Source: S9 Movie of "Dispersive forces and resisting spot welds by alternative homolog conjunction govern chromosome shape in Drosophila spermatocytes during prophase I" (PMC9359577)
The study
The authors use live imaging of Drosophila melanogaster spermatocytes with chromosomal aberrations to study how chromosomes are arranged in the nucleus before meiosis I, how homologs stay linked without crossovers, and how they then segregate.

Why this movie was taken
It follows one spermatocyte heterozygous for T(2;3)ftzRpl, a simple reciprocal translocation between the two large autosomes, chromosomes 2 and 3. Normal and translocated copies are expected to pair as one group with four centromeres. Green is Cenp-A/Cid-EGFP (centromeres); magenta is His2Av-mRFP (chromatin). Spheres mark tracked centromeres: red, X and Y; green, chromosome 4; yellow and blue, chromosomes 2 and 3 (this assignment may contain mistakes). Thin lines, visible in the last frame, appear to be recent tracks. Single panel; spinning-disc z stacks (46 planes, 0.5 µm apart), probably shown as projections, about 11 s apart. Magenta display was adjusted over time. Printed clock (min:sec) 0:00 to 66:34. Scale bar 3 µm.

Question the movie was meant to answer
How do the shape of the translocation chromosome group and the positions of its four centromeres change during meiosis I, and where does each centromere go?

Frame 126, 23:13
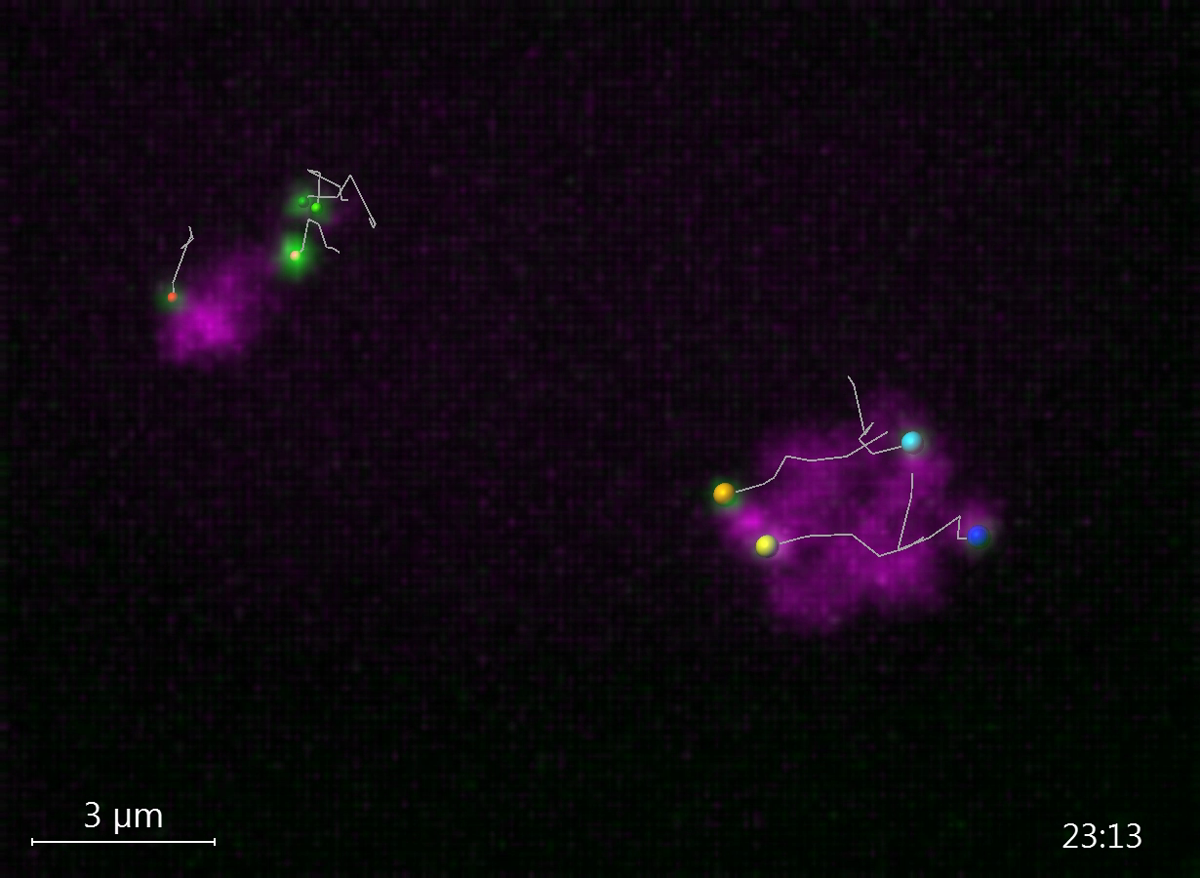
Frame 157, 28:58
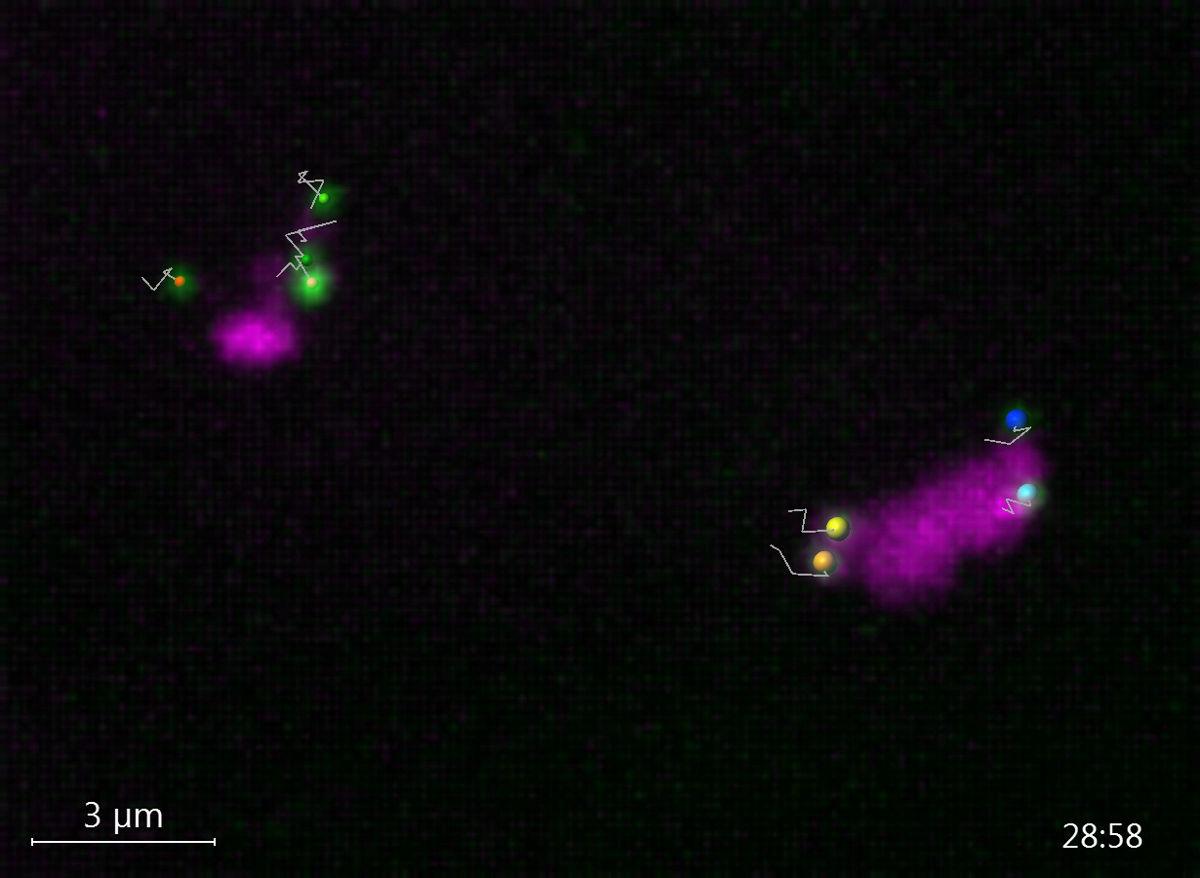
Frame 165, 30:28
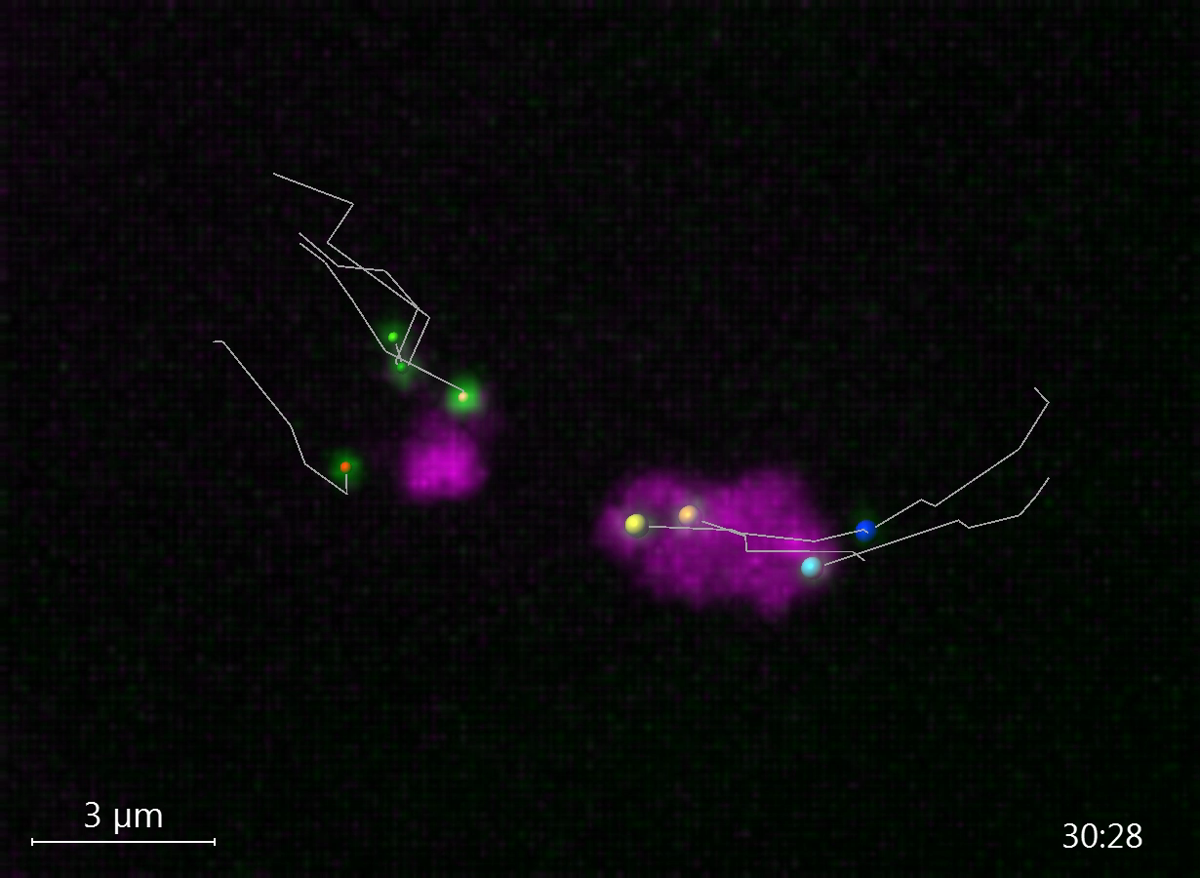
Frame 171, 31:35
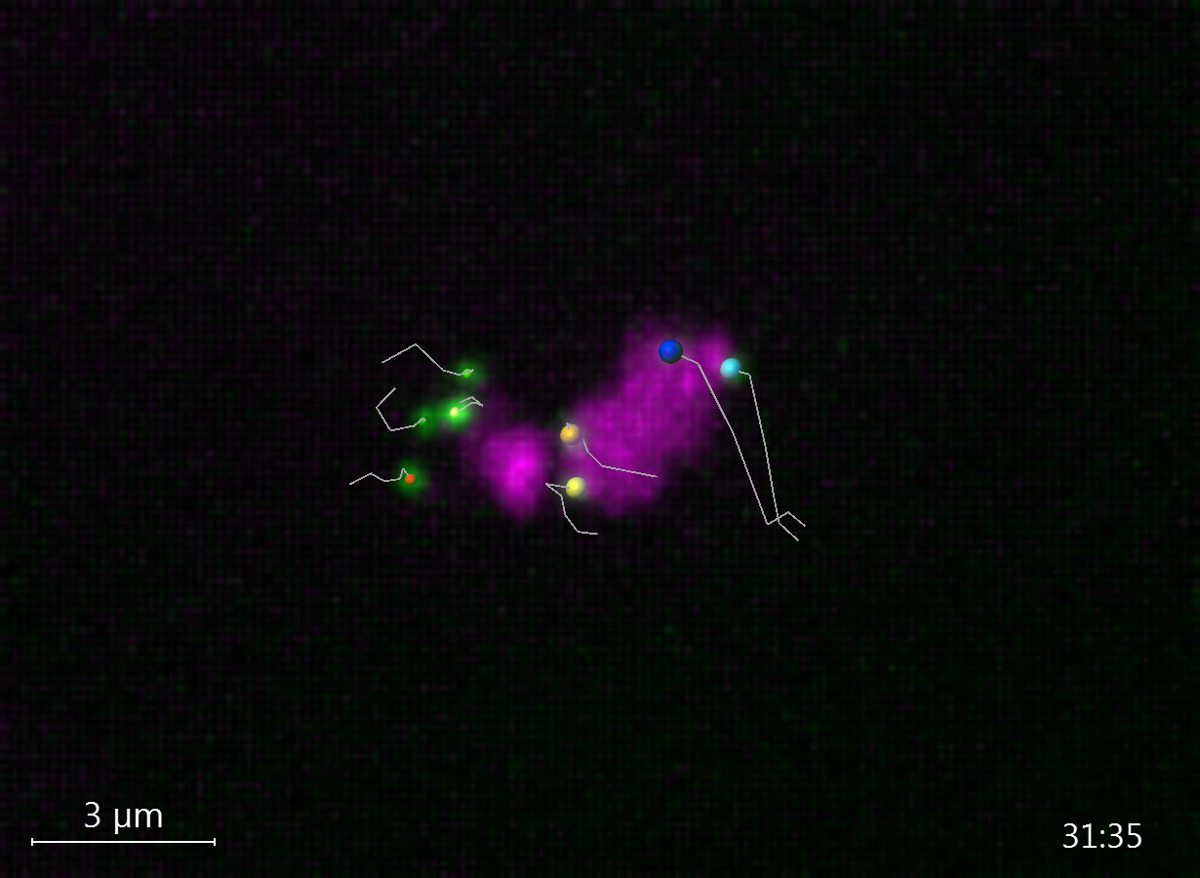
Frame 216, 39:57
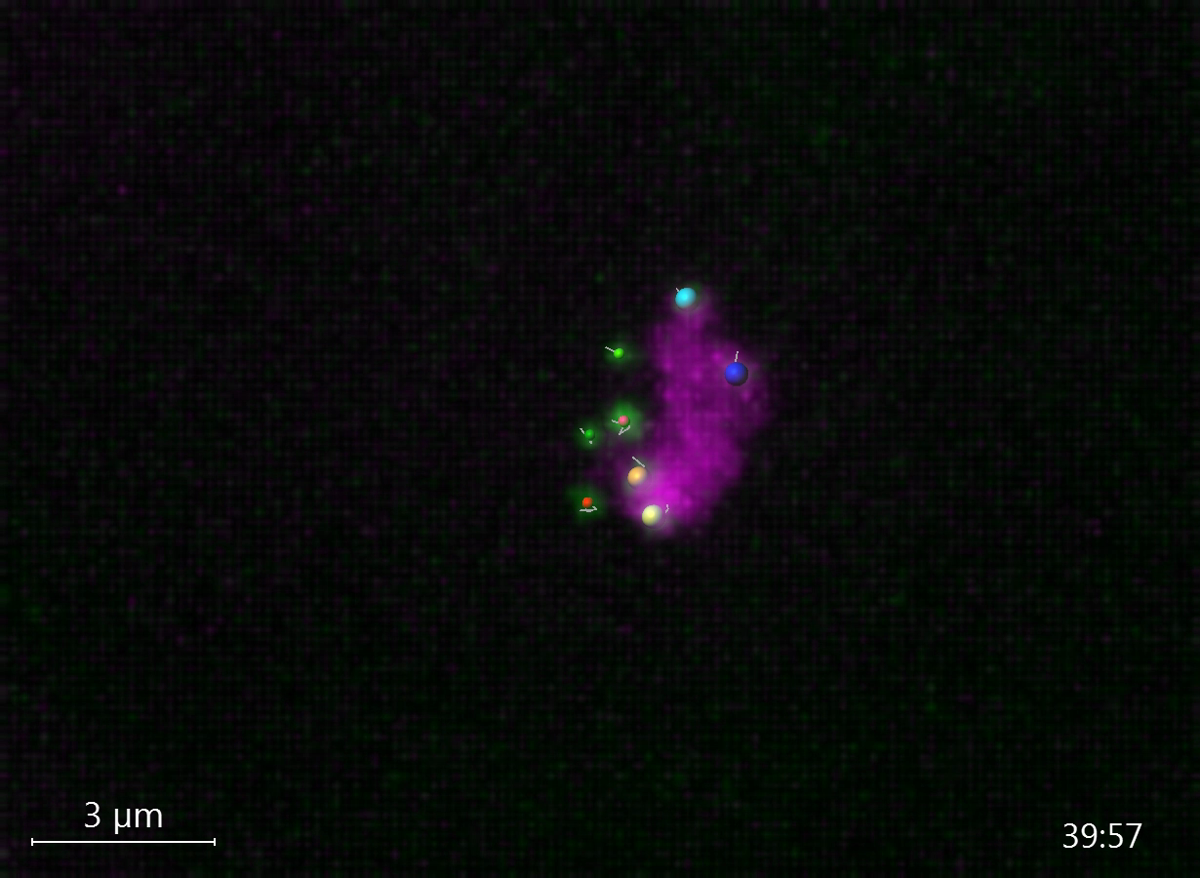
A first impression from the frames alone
Centromeres that were neighbours in prophase face the same pole and co-segregate, an adjacent-2-like outcome that is never corrected. Seen: the two pairs that lay together in the prophase territory are opposed by 23:13. They keep that arrangement through a sideways swing, a turn of about 75°, congression and a long metaphase, and segregate as the same pairs at 62:17–66:34. Established: a quadrivalent can orient in alternate, adjacent-1 or adjacent-2 fashion, and homologous centromeres normally go to opposite poles. Inference: without crossovers, conjunction along the arms may let tension stabilise any two-to-two arrangement, so prophase proximity may bias which kinetochores capture the same pole. The identity claim depends on the chromosome assignment. If identities were assigned partly from proximity, the adjacent-2 reading would be circular.

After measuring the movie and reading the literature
Ring of four chromosomes splits into neighbouring pairs
In one fly sperm-forming cell, a ring of four linked chromosomes turns over, lines up with neighbouring centromeres facing the same pole and divides that way, as the source paper already shows; closeness before division did not predict shared poles in either of two comparison cells.

Two tests that the claim needs cannot be run on this movie: chromosome-specific labels for adjacent-2, and many cells in 3D for a prophase bias. What follows is one cell in projection.

The segregation itself is real. Cyan and blue oppose orange and yellow in 234 of 234 frames from 126 to the end, with a gap of at least 1.25 µm, and separate as those pairs to 11.9 µm. The axis turns about 70° and then holds.

Two details were wrong. The pairs were already on opposite sides, and exchanged sides in about 1.3 minutes, as if the ring turned over. Only orange and yellow were close in prophase; cyan and blue averaged 5.6 µm apart in the first 20 frames and were never the closest pair, although the final pairing had the smallest summed distance in 93 of 115 early frames.

The exchange is also the weakest tracking step. Blue and yellow come within 0.34 µm, and swapping them costs no more than the authors' link; one swap would make the result alternate. Two observations speak against that. Neighbour order is mirrored but unchanged, and with the spheres masked a central hole reappears in all six frames 126-131. The hole is then missing in 28 of 28 frames from 133 to 160, which weakens but does not overturn this, because the paper sees holes only in optimally resolved cases.

Adjacent-2 is favoured, not secure. The authors used histone brightness, not proximity, so the assignment is not circular as described. Cyan and blue are brighter just before orientation, but blue is not brighter earlier and is dimmer than yellow later. The authors warn that exactly this distinction may be mistaken.

A prophase proximity rule has no support in 2 of 2 comparison cells. In S8 the closest pair for frames 61-160 separated, although the pair closest earlier stayed together. In S11, seen only in prometaphase, close neighbours went to opposite poles. In a ring, adjacent segregation sends neighbours together by definition.

Fig 5C shows this very cell, flip included, and the text calls S9 adjacent 2:2. The paper also raises stabilised syntelic attachment. The cause, tension, is untested here; PMC5957430 supports it for normal bivalents. Little is new: a distance measurement and the timing of one flip. The core finding is sound and already published; its extra hypothesis is unsupported.

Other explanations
(a) Adjacent-1 through chr2/chr3 misassignment: about 0.3. For: subtle blobs, blue not bright early or late, authors' caveat. Against: cyan and blue both brighter just before orientation.
(b) Alternate orientation hidden by one blue/yellow swap at frame 122: about 0.1. For: link cost, no hole in frames 133-160, and yellow brighter than blue afterwards. Against: it breaks the conserved neighbour order, and a hole at frames 126-131 is not expected after folding, which in the paper and S11 removes it. A double swap leaves the partition unchanged.
(c) Prophase closeness biases a shared pole: about 0.1. For: orange-yellow were closest and stayed together; the final pairing had the smallest summed distance in 93 of 115 early frames. In S8 cyan-blue, closest in frames 1-60 (3.87 µm), also stayed together. Against: cyan-blue were far apart in S9; in S8 orange-yellow, closest in frames 61-160 (2.61 then 2.41 µm), separated; in S11 neighbours yellow and orange were drawn to opposite poles. Under random 2:2 pairing any given pair co-segregates one time in three, and in adjacent segregation ring neighbours go together by definition.
(d) Display artefact: very unlikely for the partition; Cid signal accompanies the spheres.

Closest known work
PMC9359577 (opened; source, nearest): same cell, same adjacent outcome, same idea of stabilised syntelic attachment. Left over: the prophase-distance measurement and the timing of the side exchange, in one cell.
PMC5957430 (opened at passages): same lab system, normal bivalents; chr3 histone blobs with a lacO-marked chr2 line; rapid bi-orientation, few re-orientations, tension stabilises attachment.
PMC13400751 (opened at passages): yeast translocation quadrivalents with non-random segregation, adjacent-1 with crossovers favoured; genetic readout, crossovers present.
PMC9408970 (not opened, search listing only): quadrivalent in achiasmate scorpion male meiosis.
PMC4847790 (opened, no matching passage): nothing used.

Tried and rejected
First colour tracker returned nothing; repeated in a check. Swap test: a single swap is not excluded by step length at frame 122. Green brightness does not separate blue from yellow. Histone brightness after orientation is confounded by overlap and display rescaling. First hole measurement was contaminated by spheres and was repeated with them masked; it finds the visible pre-flip ring in 11 of 17 frames, so it can detect a hole. Proximity rule failed in S8 and S11. S10 has no prophase frames; S13 is another genotype with a rotating view and was not scored. Literature searches on quadrivalent orientation found no test of prophase proximity.

